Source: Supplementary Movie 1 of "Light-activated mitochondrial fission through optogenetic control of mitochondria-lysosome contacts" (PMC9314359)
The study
The authors build a light-controlled tool for manipulating contacts between mitochondria and lysosomes in living cultured cells, using the plant protein pair CRY2 and CIB, a blue-light-sensitive heterodimerizer, and ask what it does to mitochondria.

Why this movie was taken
It is a preliminary test of the protein pair, without the organelle-targeted constructs. Living BHK-21 cells (baby hamster kidney fibroblasts) were co-transfected with CRY2PHR-mCherry-Raf1, which carries no organelle-targeting tag, and CIB-GFP-CAAX, which is anchored at the plasma membrane. Only a red channel is seen in the frames supplied; it reports mCherry, and so where the CRY2 fusion is. Single panel, confocal, 40x oil objective. Ten pulses of 488-nm light (which both activates CRY2 and excites GFP) and 555-nm light (which excites mCherry) were given, one every 2 s; 10 frames, with the printed clock running from 00:00 to 00:18 (18 s). Scale bar 25 µm.

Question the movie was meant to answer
Does the distribution of the CRY2 fusion protein inside the cells change during pulsed blue light, and if so, where and how soon?

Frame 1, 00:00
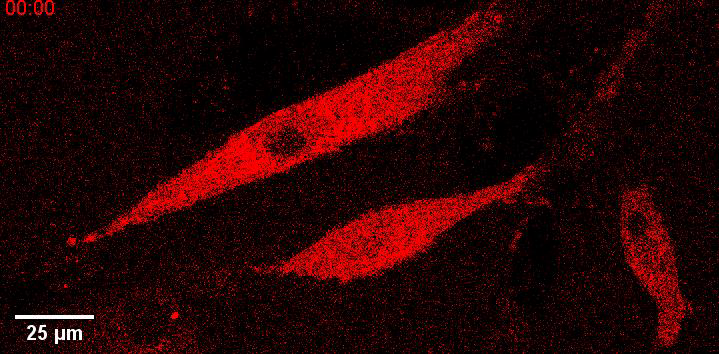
These BHK-21 fibroblasts carry the two halves of a plant light switch. CRY2PHR, fused to mCherry and Raf1, has no organelle-targeting tag and should diffuse through the cytosol, while CIB-GFP is held on the inner face of the plasma membrane by its lipid-modified CAAX tail. In other work, blue light absorbed by CRY2's flavin changes the protein's shape so that it binds CIB within seconds, and the pair separates over minutes in the dark. Diffusing CRY2 that meets CIB should therefore be captured at the membrane, draining the cytosol. Light-driven CRY2 self-association, which would give scattered puncta, is another possible response.

At the start, the CRY2 fusion is still essentially cytosolic: mCherry fills the spindle-shaped cell bodies and their tapering processes, with no continuous bright rim at the cell edges and no obvious clusters. In the upper cell it is depleted from a rounded area, probably the nucleus, since a fusion of roughly 150 kDa should not pass nuclear pores freely. The cells differ in brightness, probably because transfection gave them different amounts of protein. CIB is not visible here, so its presence in each cell must be inferred from what CRY2 does next.

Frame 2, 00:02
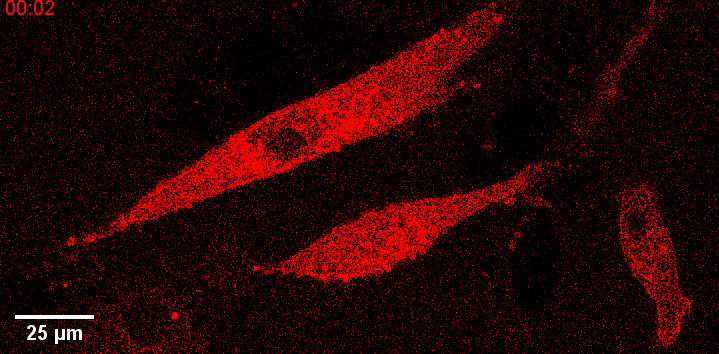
Within one 2-second interval, the CRY2 fusion has begun leaving the cytosol for the edge in all three cells. The small, dim cell at the right is furthest ahead: mCherry falls by about a fifth in its interior and nearly doubles along its margin. The upper cell loses about 14% of its interior signal and the middle cell about 9%, while the margins of both brighten by nearly half. Photobleaching alone could dim the interior but would not brighten the edge, so early capture by CIB at the plasma membrane is the better reading. A small focus shift could sharpen the margins a little.

In other work, CRY2 emptied almost completely from the cytosol onto CIB-bearing ER after a single light pulse (PMC5601944). ER runs throughout the cell, whereas here the fusion must cross micrometres of cytosol to reach the surface, so partial draining is plausible. The small cell may lead because it holds less CRY2 per CIB site, or because it is thin. No scattered puncta have appeared, so CRY2 self-clustering is not evident.

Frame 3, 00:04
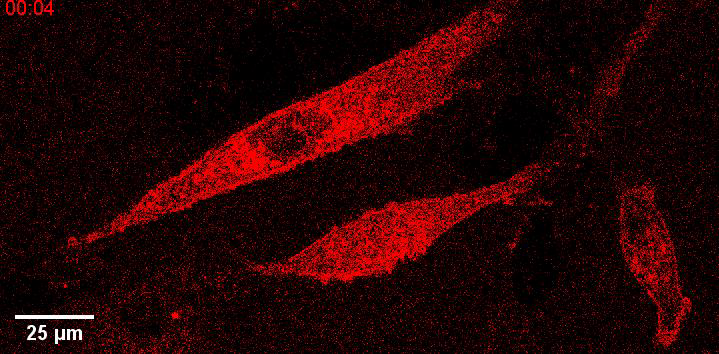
The CRY2 fusion keeps leaving the cytosol, and the middle cell is clearly part of the response. In that cell's tapering process, mCherry now draws two brighter lines around a core that has lost about a third of its starting signal, and its lower margin stands out from thinning cytosol beside the tapered end. Its thick centre has lost less than a tenth, so it looks full as a whole. The upper cell's interior is about a quarter below its starting level while its margins have brightened, as expected if CIB at the plasma membrane traps CRY2 as it diffuses past.

The dark area around the upper cell's nucleus looks wider because a zone beside it, nearly as bright as other cytosol at the start, has lost almost 40% of its mCherry. Probably this is thin cytosol next to the nucleus or over its sloping side, close to membrane. Signal along the nuclear border itself has held, so it begins to show as a brighter arc.

The small cell has drained further: its lower end is already nearly hollow, outlined by its margin and the folded protrusion.

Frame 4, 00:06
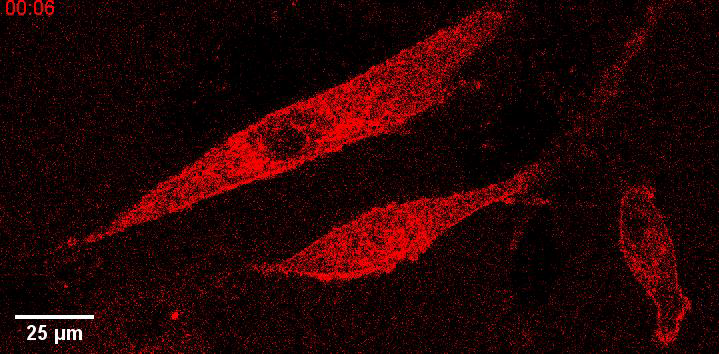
CRY2 keeps draining from the cytosol of all three cells, but more slowly: the larger cells' interiors lose about 3-4% of their starting mCherry in this interval, roughly half or less of the loss over the previous one. The margins barely brighten in the same time. Slowing is expected once the CRY2 nearest the membrane has been caught, or as free CIB sites fill. In the middle cell, the thinning is plainest just inside the lower margin, where mCherry stands out as a bright band; its thick centre is unchanged.

In the upper cell, a brighter band follows the lower edge beside and beyond the nucleus, and the cytosol just inside it is patchier. The drained zone beside the nucleus remains dark, so its loss was not a one-frame change of focus. The brighter arc between that zone and the dark nuclear disc is easier to see, because cytosol outside it has thinned while the arc has not.

The small cell remains furthest along, with a sharper outline and an interior at about 60% of its starting level. No scattered CRY2 clusters have formed.

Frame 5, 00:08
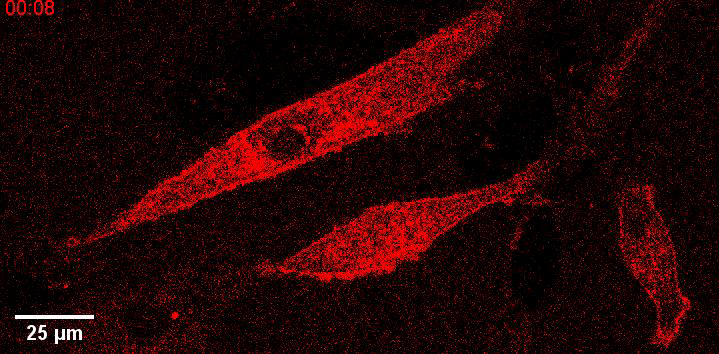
Recruitment continues in the two larger cells, whose interiors lose a further few percent of their starting signal while their margins brighten slightly; the small cell changes little in this step. The CRY2 fusion now marks the middle cell's upper margin more strongly, and both sides of its tapering process remain lined around a thinner core. The thin process shows capture clearly, probably because CRY2 there has only a short way to diffuse to CIB, while the thick cell body still holds much mCherry. In the small cell, the outline and folded lower protrusion persist around a paler but not empty interior.

In the upper cell, the curved band along one side of the nucleus stands out more. It has kept roughly its starting brightness while the cytosol just outside it has lost about half, so it is being exposed by draining more than built up. Retained signal fits CRY2 bound to CIB on perinuclear membrane, since other CAAX proteins that fail to move on accumulate on Golgi, ER and nuclear envelope (PMC7893820). A membrane fold or a trapped strip of cytosol is also possible. The thick cytoplasm flanking the nucleus remains bright, so draining is incomplete after four intervals.

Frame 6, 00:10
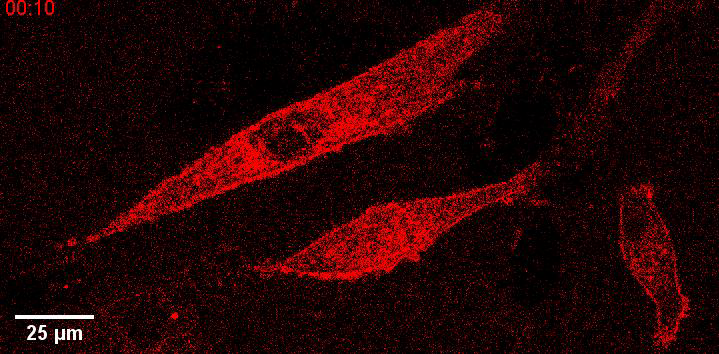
CIB at the plasma membrane keeps capturing the CRY2 fusion, and the small cell shows it best: mCherry draws a thin, nearly continuous line down both long sides, while its interior has fallen to about half its starting level. The upper part has paled most, around a dark oval that is probably its nucleus. In the middle cell, the lower margin has become a smoother, more continuous bright band with thinner cytosol just inside it toward the tapered end. The thick centre of that cell stays bright and hardly changes, so its remaining mCherry is either unbound CRY2 or CRY2 on upper and lower membranes within the optical section.

In the upper cell, the interior has thinned a little more and the lower margin of its far end stands out as a line. The curved band beside the nucleus persists, so it is probably a real structure. Because the cytosol on its outer side has drained while the band has not, a strip of freely diffusing cytosol is a weaker explanation than CIB-bearing internal membrane or a fold, though mCherry alone cannot decide. After five intervals the response is a slowing shift from cytosol to edge, without scattered CRY2 clusters.

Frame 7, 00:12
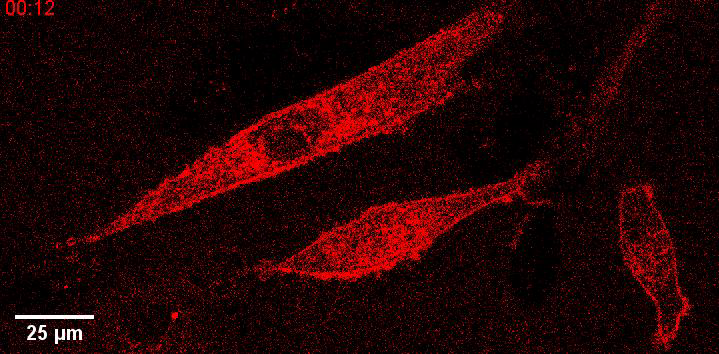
CIB's capture of the CRY2 fusion has nearly levelled off in this interval: only the upper cell's interior loses a little more mCherry, while the other two are on average unchanged. In the middle cell, thin cytosol beneath the humped upper margin and in the core of the tapering process looks slightly paler between bright lines, and small projections where the process narrows are easy to see. Its thick centre is no dimmer. If distance to membrane alone set the rate, this centre should also keep draining, so limited free CIB, partial CRY2 activation or signal from membranes above and below may explain what remains. In the small cell, mCherry also outlines the upper end, so the rim nearly encloses a paler interior.

The upper cell's broad far end is patchy. The patches are irregular and merge, unlike discrete CRY2 clusters, and many keep their places between frames, so they are probably real cell structure: organelles that exclude the protein, or internal membranes that hold it. The curved band persists between the nuclear disc and the drained zone outside it. CIB-bearing envelope and a fold both fit that position.

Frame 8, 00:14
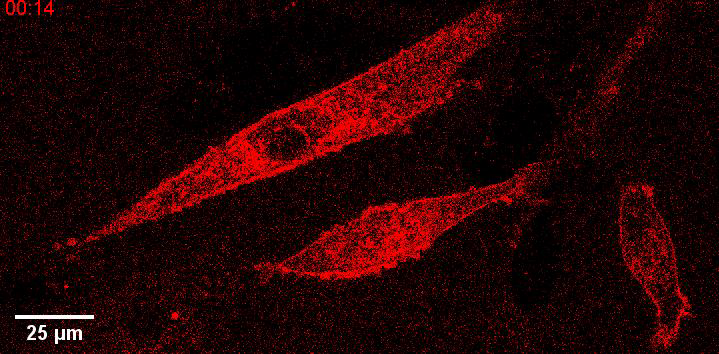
CIB at the plasma membrane draws a little more CRY2 from the cytosol. The upper cell shows this best: mCherry strengthens slightly at its margin, with a sharper line along the upper side, while the broad cytosol beneath has dimmed by another few percent and is patchy. The dense cytoplasm beside the nucleus remains the brightest part of the interior. In the middle cell, the humped upper margin is a bright band over paler cytosol, much as in the previous frame, and the centre is still full. The small cell's folded lower end stays hollow between bright edges.

The curved band forms a thin arc hugging one side of the round, dark nuclear area. It is about as bright as at the start, while the cytosol just outside has lost half its signal, which favours CRY2 held on CIB-bearing perinuclear membrane, such as the ER-linked nuclear envelope. A nuclear fold remains possible without the GFP channel. The shift continues to slow, with no scattered CRY2 clusters.

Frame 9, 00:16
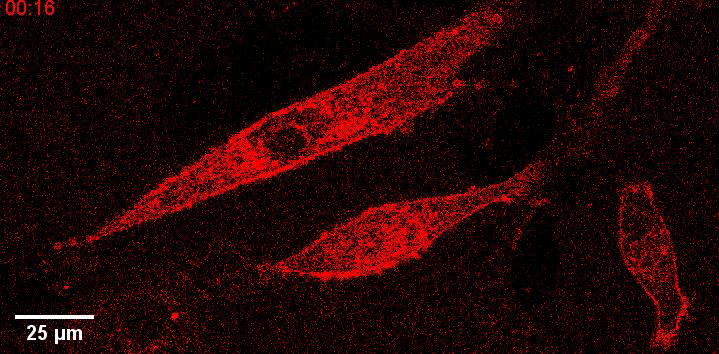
CIB's capture of the CRY2 fusion at the plasma membrane has advanced little in this interval. The margins of all three cells hold their mCherry, and the interiors lose at most one or two percent of their starting signal. In the small cell, the rim persists around an interior that is hardly different. In the upper cell, the line along the lower margin beside the nucleus holds, and the cytoplasm next to it is still bright. The middle cell's centre stays full beneath a persisting bright band over its hump.

Distance alone looks too simple an explanation for the remaining pool, since a protein this size should probably cross several micrometres in seconds. Limited free CIB, or only partial CRY2 activation per pulse, may also slow capture; in other work this same CRY2-Raf1 fusion needed about three pulses, 10 s apart, to reach half recruitment (PMC3965503). Some "interior" signal could be CRY2 on the upper and lower membranes, within the optical section. The perinuclear arc persists at similar brightness, but its identity stays open. No scattered CRY2 clusters have appeared.

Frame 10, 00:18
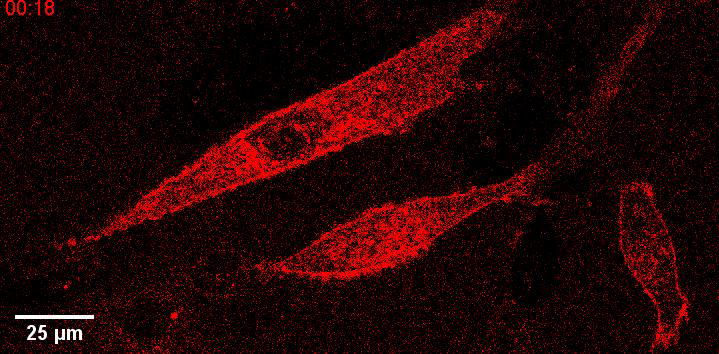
The CRY2 fusion stays partly captured at the plasma membrane, with no clear net change over this last interval. In the middle cell, mCherry still forms a firm line along the lower margin, with paler cytosol just inside it toward the tapered end, while the centre remains full. The small cell keeps its rim around a pale interior.

In the upper cell, the cytoplasm beside the nucleus is still bright. The perinuclear arc looks like part of a broken ring around the dark nuclear disc, with the drained zone outside it. A ring in that place favours CRY2 on CIB-bearing nuclear envelope or nearby ER, but a nuclear fold is not excluded.

Over 18 s, then, CRY2 shifts from cytosol toward the cell edge, starting within about 2 s in all three cells and slowing thereafter, without scattered clusters. Interior mCherry ends at about 40% of its starting level in the small cell, 60% in the upper and 70% in the middle one. Capture by CIB is the likeliest cause, but this channel shows neither CIB nor an unlit control, and bleaching may contribute to the interior loss. The remaining pool probably reflects limited CIB, incomplete activation or membrane above and below the section.

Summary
The CRY2 fusion has no organelle tag and starts free in the cytosol, while CIB-GFP is anchored by its CAAX tail to the inner plasma membrane. In other work with this pair, blue light causes binding within seconds and release takes minutes in the dark (PMC3965503), so diffusing CRY2 should be captured where CIB sits. At 00:00, mCherry fills the three main cells without a distinct rim. By 00:02 all three have begun to respond: interiors lose about 9% (middle), 14% (upper) and 22% (small) of their mCherry while margins brighten by roughly 45-80%. This is the largest step of the movie. By 00:04 lines flank the middle cell's tapering process and the small cell's lower end is nearly hollow. Margins approach a plateau by about 00:08 to 00:10, while interiors drain ever more slowly, with a time constant of about 5 to 6 s. From 00:14 to 00:18 there is little further change. Interior mCherry ends near 40% of its starting level in the small cell, 60% in the upper and 70% in the middle one.

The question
Yes: the CRY2 fusion shifts partly from the cytosol to the cell edge, in all three cells within the first 2 s. Most of the edge gain is made by 00:04, and fine continuous rims are easiest to see from 00:10. Comparing 00:00 with 00:04 or 00:14 shows it best, especially in the small cell and the middle cell's thin process. Bleaching could dim the cytosol but would not brighten an edge. It may still add to the interior loss, since mCherry summed over each cell falls by about 18-33%; capture on membranes outside the optical section could do the same. The brightest pixels are saturated at the start, so early losses are approximate. Capture by CIB is the likeliest cause, but CIB-GFP is not shown and there is no unlit or CIB-free control. Reversal in the dark was not tested.

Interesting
First, the cells start together but respond to different extents: the small cell forms the fullest rim, while the middle cell's thick centre loses only about a tenth of its signal and levels off by about 00:04. Elsewhere, CRY2 emptied almost completely onto CIB-bearing ER after one pulse (PMC5601944), so binding itself need not be limiting. The CRY2-to-CIB ratio, cell thickness, or CRY2 on membranes above and below may set the apparent remainder. I am fairly sure of the difference, not its cause. Measuring mCherry and GFP per cell, with optical sections, would test this.

Second, an arc at the border of the upper cell's nucleus emerges from about 00:04 and persists, resembling a broken ring. It keeps roughly its starting brightness while the cytosol just outside loses about half. That favours CRY2 held on CIB-bearing nuclear envelope or ER over a strip of free cytosol, but a nuclear fold remains possible; confidence is moderate. GFP, DNA and envelope markers, plus a CIB without CAAX, would separate these.

Third, jagged margins and the small cell's folded protrusion become clearer from 00:02 to 00:04. Capture probably reveals existing membrane folds. Raf1 at the membrane activates ERK in other work, but ERK build-up in the nucleus was plain there only after 5 min (PMC3965503), so an ERK-driven change of shape within seconds is unlikely. An independent membrane dye and a CRY2 fusion lacking Raf1 would test this.

